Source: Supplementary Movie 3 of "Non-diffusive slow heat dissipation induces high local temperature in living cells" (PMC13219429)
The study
The authors map temperature inside living cultured COS7 cells with a fluorescent polymeric thermometer and fast fluorescence lifetime imaging. They heat a small spot in the cell with a focused 1480 nm infrared laser and follow how the temperature changes.

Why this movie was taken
It is one of three movies of single cells heated for different durations (500 ms, 1 s or 5 s); this is the 500 ms one. The thermometer was microinjected into the cytoplasm. Colour shows its fluorescence lifetime in ns, from dark blue (about 5) to dark red (nearly 9); a longer lifetime means a higher temperature. The uniform dark blue around the cell is background. Single panel, one cell. To collect enough photons, recordings from repeated heating of the same cell were averaged, aligned to the moment the laser stopped. The printed clock runs from 0.000 to 6.713 s over 50 frames, about 0.137 s apart. The time of laser onset on this clock is not stated, and no scale bar is shown.

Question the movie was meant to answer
How does fluorescence lifetime across the cell vary over time when one spot is heated for 500 ms?

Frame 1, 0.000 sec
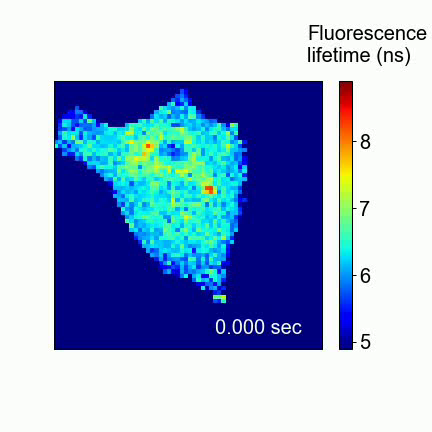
The system is a single COS7 cell, a fibroblast-like monkey kidney line, whose cytoplasm has been loaded with a polymeric thermometer. In thermometers of this type, warming makes the hydrated chain shed water and shrink, shielding the fluorophore from water so that its lifetime lengthens (PMC4333297). Water absorbs strongly at 1480 nm, so the laser will heat the cell's own water and the surrounding medium at one spot. In plain water, heat crosses ten micrometres in about a millisecond or less; the experiment asks how a crowded, membrane-filled cytoplasm warms during a 500 ms pulse and cools afterwards.

The cell is probably at its pre-heating baseline: most of its cytoplasm reads about 6 to 6.5 ns, with no broad gradient centred on one point, although laser onset is not marked. The body is spread, with tapering extensions. Lifetime is near 7 ns or more around a small patch of about 5.5 ns, whose identity is unclear. It is not readily explained as a nucleus holding little thermometer: in HeLa cells a related, cell-permeable thermometer was dimmer in the nucleus yet read a longer lifetime there than in the cytoplasm (PMC4333297). The thin margins also read low and are noisy, probably partly because they hold few photons. Two tiny foci exceed 8 ns; they could reflect clustered polymer or a distinct local environment as readily as real heat. Whether these differences persist unchanged will help separate probe environment from temperature.

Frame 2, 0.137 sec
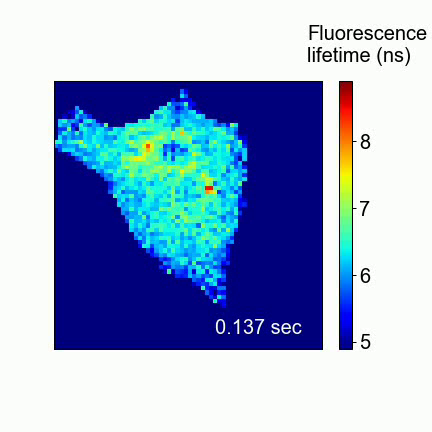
The cell is still at what looks like its resting state: no broad rise in lifetime spreads from any point, so there is no sign yet of laser heating. Most of the cytoplasm stays near 6 to 6.5 ns, and individual pixels flicker without a trend. The short-lived high reading at the tapered tip has gone, as expected where few photons are collected.

The internal pattern holds. The low patch, its surround near 7 ns and the two foci above 8 ns keep their places. Since heat in water leaves a micrometre-sized spot within about a millisecond, leftover heat could not keep the foci this sharp for 137 ms. They need either a continuous, very strong local heat source or, more probably, polymer that is clustered or in a different environment. Because repeated recordings were averaged, these features probably also stayed put between heating rounds. Persistence alone does not settle what sets the milder difference around the low patch.

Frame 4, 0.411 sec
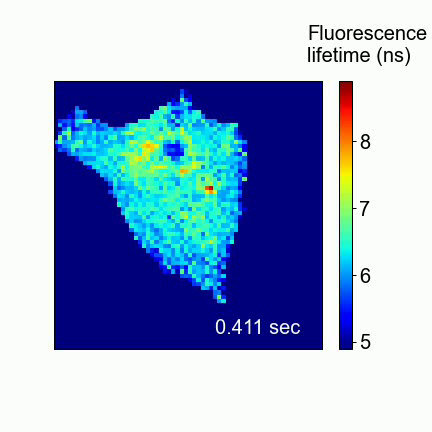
The cell still appears to be at rest, with no sign of laser heating: over these 274 ms no broad rise in lifetime spreads from any point, and most of the cytoplasm stays near 6 to 6.5 ns. This adds to the baseline against which the heating response can be judged.

The sharp focus on the far side of the low patch from the long extension remains above 8 ns, which again favours a fixed difference in the polymer or its surroundings over stray heat. The other focus has slipped to just under 8 ns and blurs into its neighbours, so my earlier description of two foci holding above 8 ns was too firm.

The low patch now reads more evenly near 5.3 ns, but a single frame cannot separate this from photon noise. It is small for a whole COS7 nucleus, so it may be a nucleolus or a vacuole with little thermometer inside; the movie cannot tell which.

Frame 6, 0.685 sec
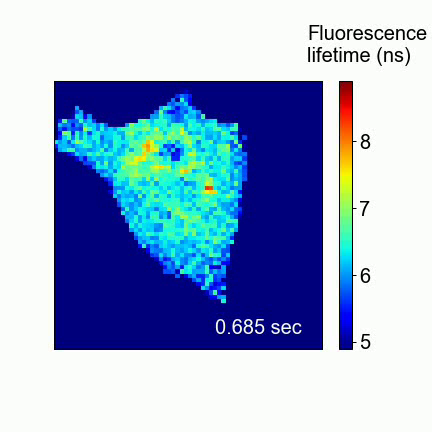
The cell is still at its resting baseline, with no rise in lifetime spreading from any point, so the heating pulse has probably not begun. Most of the cytoplasm stays near 6 to 6.5 ns, and the pixel changes over these 274 ms come and go without direction.

The low patch reads unevenly again, between about 5.3 and 6 ns, so its evenness in the last note was photon noise. The sharp focus beyond it stays above 8 ns, though a little lower than before, within its flicker.

The broader zone between the low patch and the long extension has held at about 7 to 8 ns since the start. Heat would drain from a zone this size within milliseconds, so it reflects either a continuous source or, more probably, polymer responding to local crowding or binding. Heating will therefore be read best as change from each region's own baseline, not as absolute lifetime.

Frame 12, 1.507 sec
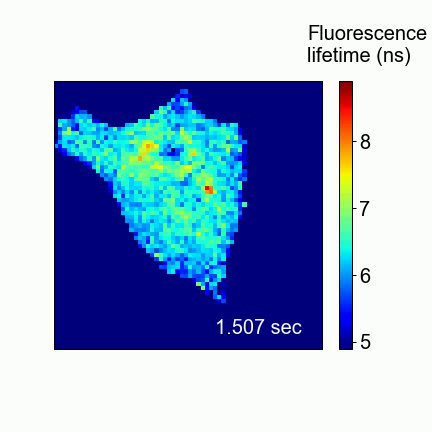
The cell is still at its resting baseline. Over these 822 ms, no part of the cytoplasm shows a sustained rise in lifetime and nothing spreads from a point. A 500 ms pulse would cover three or four consecutive frames, so a pulse strong enough to detect has not run its course here and the laser has probably not yet fired.

The cytoplasm stays mostly near 6 to 6.5 ns without drifting, so the imaging light is not progressively warming the cell by a measurable amount. The 7 to 8 ns zone beside the low patch and the sharp focus beyond it also keep their places. The focus varies between roughly 8.3 and 8.8 ns, with no trend beyond its frame-to-frame flicker. Such stability over 1.5 s strengthens the case for fixed differences in the polymer's surroundings, although a steady heat source would look equally constant.

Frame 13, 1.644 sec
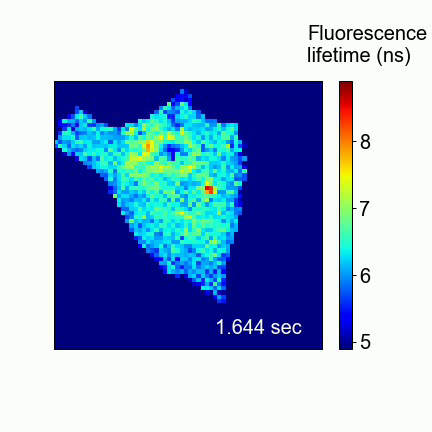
The cell is still at its resting baseline: over these 137 ms no patch of cytoplasm warms coherently and nothing spreads from a point. The sharp focus stays near 8.5 to 8.8 ns, and its slightly higher lower half is within its earlier flicker. The long extension reads a touch lower, by no more than its usual photon noise.

The 7 to 8 ns zone looks here like a broken ring around the low patch, taking in some 6 to 6.5 ns cytoplasm or nucleoplasm between them. The ring could be perinuclear cytoplasm, where ER, Golgi and other organelles crowd the polymer, with the nucleus inside it and the low patch only part of that nucleus. With no nuclear marker or scale bar this remains a guess, but it would explain a pattern that holds steady without needing heat.

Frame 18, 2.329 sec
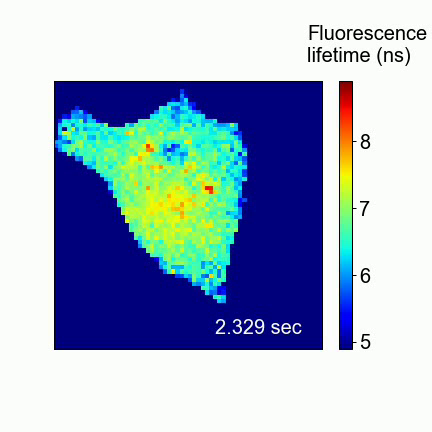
The cell is now being heated: between 2.192 and 2.329 s the cytoplasm warms in a single frame step, after holding its baseline until then. The rise peaks mid-body, between the low patch and the tapered tip, where lifetime goes from about 6.4 to 7.3 ns on average and nearly 7.8 ns at single points. The laser spot is probably at this peak, where the cell's water absorbs the infrared and heat conducts outward.

The warming is lopsided: at comparable distances from the peak, cytoplasm toward the tapered tip gains about 0.55 ns but cytoplasm on the low-patch side only about 0.2 ns, and the long extension about 0.3 ns. Conduction alone should not favour one direction so strongly. If the cell is scanned row by row from the extension side and the laser fired partway through the scan, the tip side was simply recorded later in the pulse. That most of the cell is already warm fits fast conduction, though this frame rate cannot show the spread itself.

The sharp focus barely changes, although it sits close to the warmed centre, so its polymer may already be near the collapsed, long-lifetime limit; it also lies near the top of the display scale, which could hide a rise. The low patch stays lowest, and the ring fades mainly because its surroundings have caught up. Both support reading the resting pattern as probe environment.

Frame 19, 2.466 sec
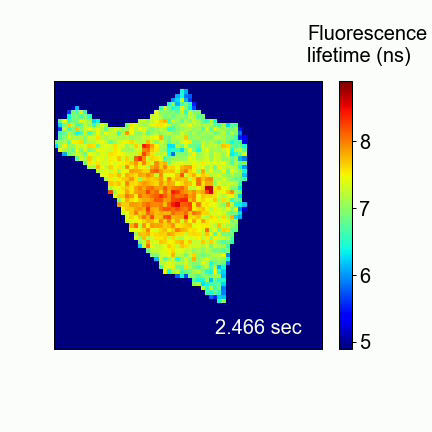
The cell has warmed further, consistent with the pulse still running. Lifetime mid-body rises from about 7.3 to 8.0 ns on average, reaching 8.5 ns at single points, and the hottest cytoplasm now forms a compact zone between the low patch and the tapered tip, nearer the sharp focus, which probably marks the laser spot. The gradient away from it fits continuous heating balanced by loss to surrounding medium.

The long extension gains nearly as much, from about 6.5 to 7.2 ns, and the cytoplasm around the low patch has gained strongly too, whereas the cytoplasm toward the tapered tip gains less, about 0.45 ns. This evens out the lopsided pattern of the previous frame. It need not mean slow heat travel: a row-by-row scan in which the laser fired partway through would have recorded the extension side largely before heating and understated its warming. Warming of the larger volume of medium could also add to the rise.

The low patch climbs from about 6.0 to 6.7 ns but remains low, so its polymer still senses heat. The sharp focus warms as well: its lower half gains about half a nanosecond, while its upper half, near 8.8 ns, sits so close to the top of the scale that a further rise would not show.

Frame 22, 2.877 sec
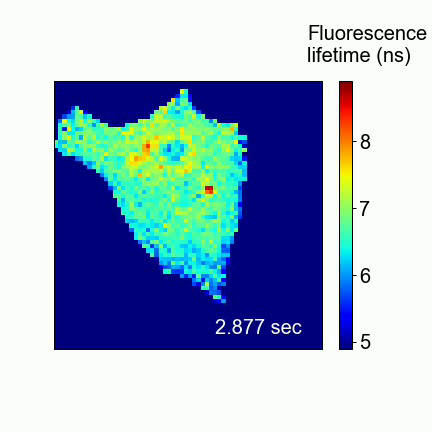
The pulse has ended and the cell has lost most of its added heat within one frame step. Until 2.740 s heating was near a plateau: the mid-body averaged about 8.0 to 8.1 ns and the long extension reached about 7.4 ns. Heat input and loss were probably near balance at the spot, though a probe nearing its upper limit would flatten the peak too. The rise was about 1.7 ns at the spot, 1.2 ns in the extension and 1.1 ns toward the tapered tip, but only 0.75 ns in the ring, which lies closer to the spot. Polymer already at a long lifetime seems to respond less, so the rise is not a direct map of temperature. At 2.740 s the tip side had already slipped by 0.1 to 0.2 ns while the extension still gained, as if the laser stopped near the end of that scan.

By 2.877 s the mid-body is down to about 6.7 ns and the hot spot is gone. Over the whole cell about 30% of the rise remains. This remainder does not follow distance from the spot: at similar distances, cytoplasm on the low-patch side keeps about 45% and cytoplasm toward the tip about 20%, hardly more than the mid-body. Scan timing probably explains this, the extension side being recorded soonest after laser-off. What remains could be warmth in cell and medium or polymer slow to rehydrate. The ring and low patch stand out again, so the resting pattern survived heating.

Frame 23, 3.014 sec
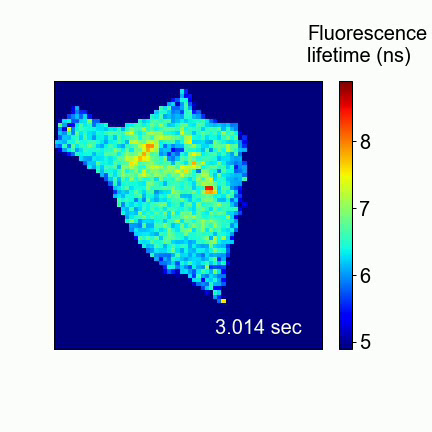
The cell is still cooling, and the broad remainder left after the pulse has now largely gone: much of the cytoplasm returns to about 6.2–6.6 ns. Averaged over the whole cell, lifetime is still about 0.13 ns above baseline, roughly a tenth of its peak rise. The long extension falls most, from about 6.7 to 6.3 ns, and the cytoplasm around the low patch falls nearly as far, whereas the mid-body, once the hottest part, drops only from about 6.7 to 6.5 ns. The tapered-tip side, as far from the spot as much of the slower-looking side, also drops little, because it too had already lost most of its rise.

The late fall is therefore not a feature of distant cytoplasm as such. It fits rows scanned from the extension side, which sampled that side soonest after laser-off; now that every region has had longer to cool, all keep a similar small fraction. That common remainder probably reflects warmth in cell and medium, though slow polymer rehydration or slow heat release by the crowded cytoplasm remains possible.

The low patch falls from about 6.3 to 5.9 ns, while the ring and sharp focus persist, again like the resting pattern.

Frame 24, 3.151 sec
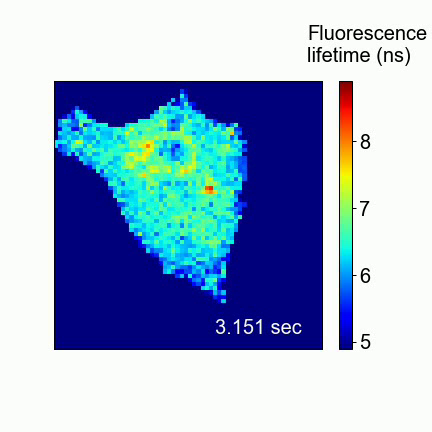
The cell has nearly finished cooling. Most of its cytoplasm now reads about 6.2–6.6 ns, and the changes over these 137 ms are little larger than its resting flicker. The long extension has slipped slightly further, to about 6.3 ns, while the mid-body stays near 6.5 ns, about a tenth of a nanosecond above its value just before the pulse. Any remaining warmth is too small to see at single points, but averaged over the whole cell lifetime is still about 0.09 ns above baseline, well beyond the 0.01 ns scatter of that average at rest, and it is still falling.

More than nine tenths of the added lifetime has gone within about 0.4 s of laser-off, so most of the polymer has also rehydrated by then. That limits how slow its recovery can be, but does not separate probe lag from lingering heat in the small tail that is left.

The ring, now about 7.2 ns on average, is close to its resting value around the low patch, and the sharp focus keeps its place. Their recovery with the heat nearly gone again favours fixed differences in the polymer's surroundings, with a perinuclear origin still a guess.

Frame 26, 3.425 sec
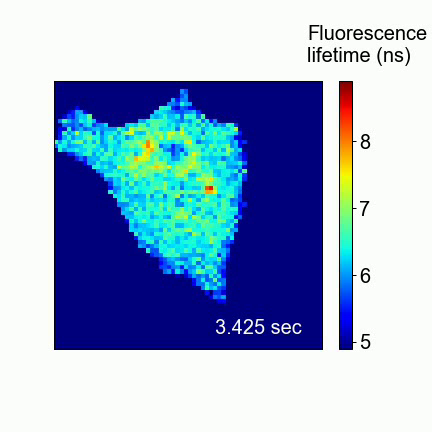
The cell is almost back at rest: over these 274 ms no single region cools beyond its frame-to-frame flicker, and most of the cytoplasm reads about 6.2–6.5 ns, as before the pulse. The mid-body, where heating peaked, no longer stands out from the cytoplasm around it, and the long extension holds near 6.2–6.3 ns. Averaged over the whole cell, however, lifetime eases from about 0.09 to 0.06 ns above baseline, so a faint tail is still running out. It could be warmth lingering in cell and medium or polymer still rehydrating, and at this size it cannot be located within the cell.

The ring near the low patch is patchier again, which is probably photon noise. The ring, low patch and sharp focus, still near 8.5–8.8 ns, otherwise keep their places. The pulse therefore left no visible lasting change in the polymer's distribution or surroundings, although averaging repeated heating rounds could hide small changes that built up between them.

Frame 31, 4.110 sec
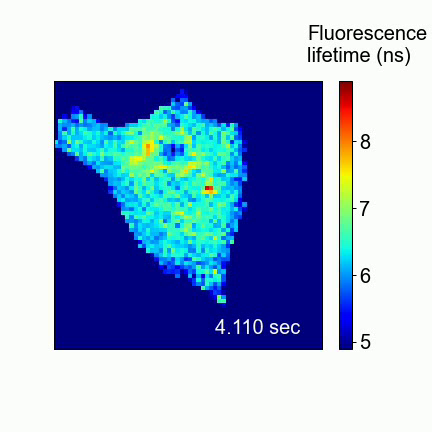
The cell looks at rest: over these 685 ms most of its cytoplasm holds about 6.2–6.5 ns, and neither the mid-body nor the long extension drifts beyond its flicker. Averaged over the whole cell, though, lifetime goes on settling, from about 0.06 to 0.03 ns above baseline. By 4.110 s, about 1.2–1.4 s after laser-off, only some 2% of the peak rise is left as warmth in cell and medium or polymer still to rehydrate. Nor does any later rise appear, so this pulse triggers no delayed heating by the cell large enough to detect.

The low patch averages about 5.7 ns, with a centre near 5.2 ns, lower than at 3.425 s. This lies within the patch's pre-pulse range and the region is small, so photon noise is likelier than late recovery. The ring and the sharp focus, near 8.5–8.9 ns, keep their places long after most of the heat has gone, as expected if they reflect the polymer's surroundings.

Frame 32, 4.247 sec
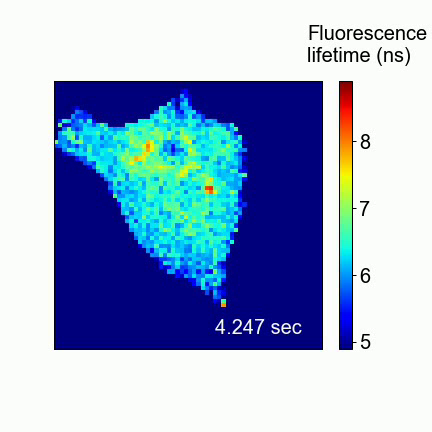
The cell remains at rest: over these 137 ms most of its cytoplasm holds about 6.2–6.5 ns, and neither the mid-body nor the long extension shifts beyond its flicker.

The low patch reads mostly about 5.5–6 ns, with only its centre nearer 5.3 ns. It has therefore moved back up rather than continuing down, which supports reading its dip in the last note as photon noise and not as late cooling or slow polymer recovery. A pixel near 8 ns at the extreme tapered tip is almost certainly noise too: the tip is thin, the neighbouring cytoplasm stays low, and a similar flash there at the start vanished within one frame.

The ring shows on both sides of the low patch, and the sharp focus, now about 8.3–8.5 ns, stays in place within its earlier range. Neither adds evidence of lingering heat.

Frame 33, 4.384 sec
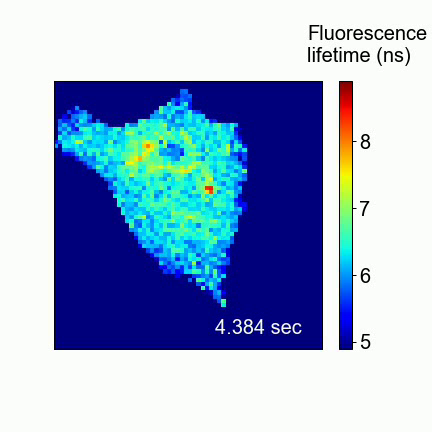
The cell remains at rest: over these 137 ms most of its cytoplasm holds about 6.2–6.5 ns, and neither the mid-body nor the long extension shifts beyond its flicker. About 1.5 s after laser-off, cell and medium therefore show no remaining warmth, and the polymer no unfinished recovery, that can be seen by eye.

The near-8 ns reading at the extreme tapered tip has dropped to about 6.5 ns within one frame, confirming that it was photon noise and not local heat. The low patch reads more evenly, mostly about 5.7–6 ns, without the darker centre of the last frame, so its inner detail is also within noise. The ring and the sharp focus, near 8.5 ns, keep their places, still as expected if the polymer's surroundings set them.

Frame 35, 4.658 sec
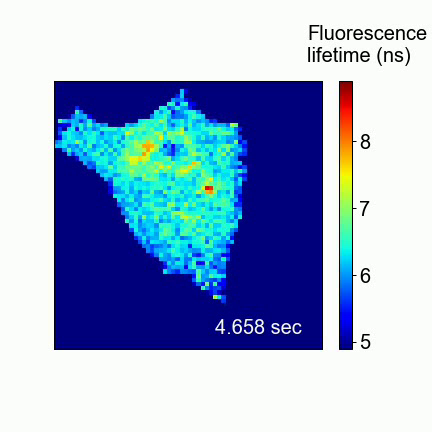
The cell remains at rest: over these 274 ms most of its cytoplasm holds about 6.2–6.5 ns, with no sustained drift in the long extension or toward the tapered tip. A few mid-body points near 7 ns stand out close to where heating peaked. They are not leftover heat: heat in so small a spot would have drained within milliseconds of laser-off, and the most consistent of them averaged about 7.2 ns before the pulse as well. A slight, fixed difference in the polymer's surroundings is therefore more likely than photon noise.

The 7–8 ns zone between the low patch and the long extension looks slightly fuller, but it has flickered this much before, as has the low patch, whose centre is again near 5.3 ns. The sharp focus, near 8.5–8.8 ns, also keeps its place. About 1.8 s after laser-off, the cell shows neither a delayed temperature response nor a lasting change in the thermometer that can be seen by eye.

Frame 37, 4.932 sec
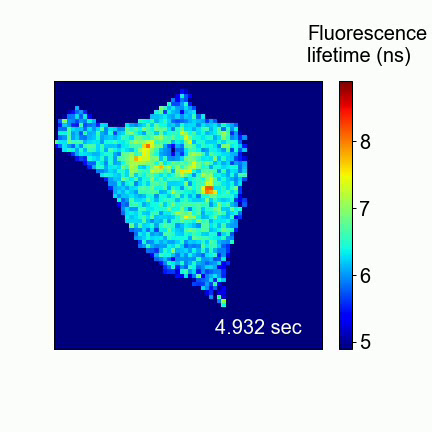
The cell remains at rest: over these 274 ms most of its cytoplasm holds about 6.2–6.5 ns, and neither the long extension nor the cytoplasm toward the tapered tip drifts beyond its flicker. About 2 s after laser-off, no remaining warmth or unfinished polymer recovery can be seen by eye.

The few mid-body points near 7 ns turn up again in about the same place. With the same small excess already present before the pulse, their persistence fits a slight, fixed difference in the polymer's surroundings, such as an organelle held in place across the averaged recordings, although nothing here identifies it.

The sharp focus has eased from about 8.7 to 8.2 ns, but it read nearly this low at 4.247 s and then rose again, so this is not evidence of cooling. The low patch, still near 5.2–5.8 ns, and the patchy ring around it also keep their places.

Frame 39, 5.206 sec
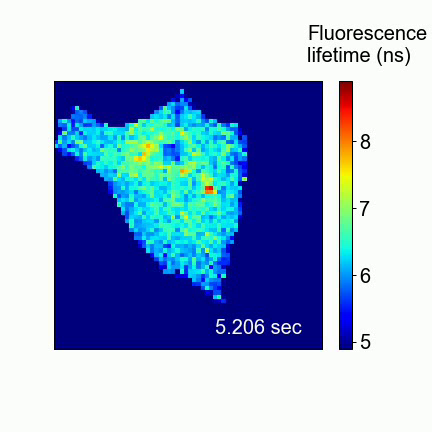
The cell remains at rest: over these 274 ms most of its cytoplasm holds about 6.2–6.5 ns, and neither the long extension nor the cytoplasm toward the tapered tip drifts beyond its flicker. About 2.3 s after laser-off, neither leftover warmth nor a delayed response of the cell is visible by eye.

The sharp focus has climbed back from about 8.3 to 8.7 ns, mainly in its upper half, while the brightest part of the zone toward the long extension eased from about 8.2 to 7.8 ns. These opposite, small changes lie within each region's earlier range, so they fit photon noise better than a shared temperature change. The mid-body pixels at about 7 ns or slightly above recur near the same place, modestly strengthening the case for a fixed local difference in the polymer's surroundings. The low patch, now about 5.4–5.8 ns, has lost its darker centre again, as noise would allow.

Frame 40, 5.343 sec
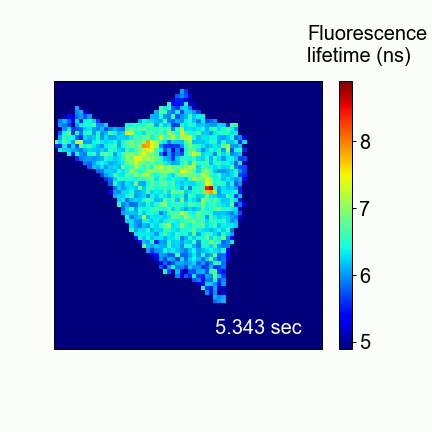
The cell remains at rest: over these 137 ms most of its cytoplasm holds about 6.2–6.5 ns, and neither the long extension nor the cytoplasm toward the tapered tip drifts beyond its flicker. About 2.5 s after laser-off, no leftover heat or delayed response is visible by eye.

The ring at about 7–7.5 ns still borders the low patch, and the patch looks wider, near 5.2–5.8 ns. Its outline has sharpened and blurred like this before, so photon noise is the likelier reason, but the repeated return of the same arrangement fits a fixed difference in the polymer's surroundings, perhaps perinuclear. The sharp focus, near 8.8 ns in its upper half and 8 ns below, also stays within its range.

The mid-body points near 7 ns look weaker and more scattered, though one still reads about 7 ns in its earlier place. A dip of this size is within single-frame noise, and because the same excess was there before the pulse and through most of the recovery, it does not argue against a fixed local difference.

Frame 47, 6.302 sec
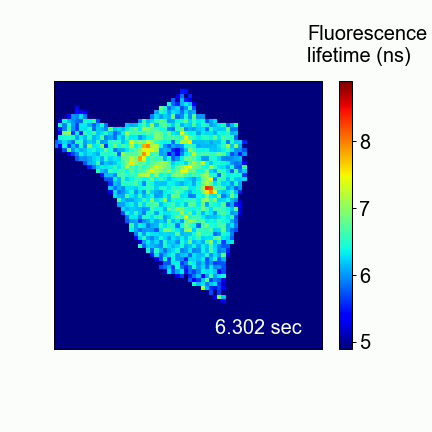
The cell remains at rest: over these 959 ms most of its cytoplasm holds about 6.2–6.5 ns, and neither the long extension nor the cytoplasm toward the tapered tip drifts beyond its flicker. About 3.5 s after laser-off, neither leftover heat nor a delayed cellular response is visible by eye.

The ring is again broken into segments of about 7–8 ns, separated from the low patch in places by 6–6.5 ns material, much as at 1.644 s before the pulse. Its two segments facing the mid-body recur through most of this interval, so the ring's breaks are probably partly real and not all photon noise. Unevenly packed perinuclear organelles could produce this, still a guess without a nuclear marker.

The sharp focus, at about 8.3–8.5 ns, and the low patch, which looks narrower with a centre near 5.3 ns, stay within their earlier ranges.

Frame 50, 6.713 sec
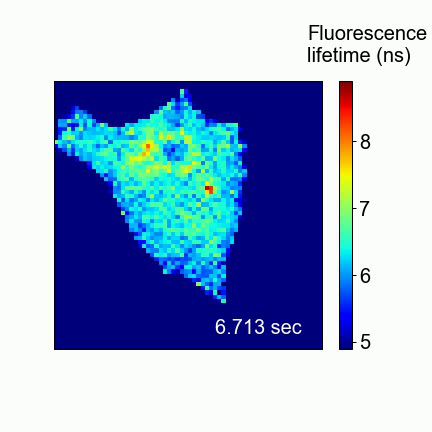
The cell ends the recording at rest: over these 411 ms most of its cytoplasm holds about 6.2–6.6 ns, with no sustained drift in the long extension or toward the tapered tip. About 3.9 s after laser-off, the whole-cell average is back at its pre-pulse value, with no delayed response.

A small mid-body cluster slightly above 7 ns dissolves into diffuse 6.5–7 ns cytoplasm, but its most consistent point still reads about 7 ns, as it did before the pulse, so a weak fixed difference in the polymer's surroundings is likely there. The sharp focus, near 8.8 ns, the patchy ring and the low patch, now about 5.4–5.9 ns, match their pre-pulse arrangement, so the heating was reversible as far as this averaged movie shows.

Across the movie, lifetime rose about 1.7 ns at the spot and still 1.0–1.2 ns in the far parts of the cell, lost more than nine tenths of that rise within about 0.4 s, and ran out the rest as a faint whole-cell tail over a further 1–1.5 s. Whether that tail was lingering warmth in cell and medium, slow heat release from cytoplasm or polymer lag remains open.

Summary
The COS7 cell's water absorbs 1480 nm light at one spot and passes the heat to the surrounding cytoplasm and medium. The injected polymer reports warming as a longer lifetime, in this type of thermometer because the chain sheds water and shrinks (PMC4333297). From 0 to 2.192 s the cell held its baseline, with most cytoplasm near 6–6.5 ns and a fixed pattern of a low patch, a broken 7–8 ns ring and a sharp focus above 8 ns. At 2.329 s it warmed within one frame step, most strongly mid-body. From 2.466 to 2.740 s the mid-body sat near 8 ns and the long extension climbed to about 7.4 ns. At 2.877 s the hot spot was gone and about 30% of the whole-cell rise remained, falling to about 7% at 3.151 s and 2% at 4.110 s. The cell then stayed at rest to 6.713 s, with no delayed response. The original pattern returned unchanged, so the heating was visibly reversible and the pattern probably reflects the polymer's surroundings more than temperature.

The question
During the 500 ms pulse, lifetime rose across the whole cell: about 1.7 ns at the mid-body spot, 1.2 ns in the long extension, 1.0–1.1 ns toward the tapered tip and far margin, and only 0.75 ns in the ring, although the ring lies nearer the spot than the extension does. Frames from 2.329 to 2.740 s show heating, and those from 2.877 s show recovery. Extension-side cytoplasm seemed to warm and cool later than the mid-body, but the tapered-tip side, equally far from the spot, did not. The lag follows scan rows more than distance, so row-by-row recording probably explains most of it. The movie answers the question clearly for the overall pattern, but only partly for timing: frames 137 ms apart cannot resolve conduction, and without a calibration lifetime cannot be converted to degrees.

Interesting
First, a small tail of warming outlasts the pulse by more than a second across the cell. I am sure of the tail, but not its cause. In the paper's 1 s and 5 s movies, of other cells, the share of the rise left about 0.8 s after laser-off is larger, roughly 10% and 16% against 3% here. Growth with heating time fits warmth stored in medium, coverslip or cytoplasm better than a fixed polymer lag. By a rough estimate, simple conduction from a heated column of water could leave a tail of this order, so special cytoplasmic heat release is not required. The same pulses in thermometer solution or fixed cells, faster line scans and a chemically different thermometer would help.

Second, regions that start at a longer lifetime gain less, from about 1.3 ns where the baseline is 6–6.3 ns to 0.75 ns where it exceeds 7 ns. Partly collapsed polymer with less range left is likely; different local heating is possible. The sharp focus fits this, but its upper half lies near the top of the display scale, which could hide its response, while its lower half did warm. Local calibration, organelle markers and an unclipped scale would test it.

Third, the low patch warms by about 1 ns, as much as most cytoplasm, yet stays low inside the patchy ring. A nucleolus or vacuole with perinuclear organelles around it is a guess. In HeLa cells a related thermometer reads longer in the nucleus than in the cytoplasm, read there as a warmer nucleus, and its response was little affected by pH, ionic strength or viscosity (PMC4333297), so neither a nuclear identity nor a purely environmental cause can be assumed. DNA, nucleolar and ER stains would decide the anatomy.

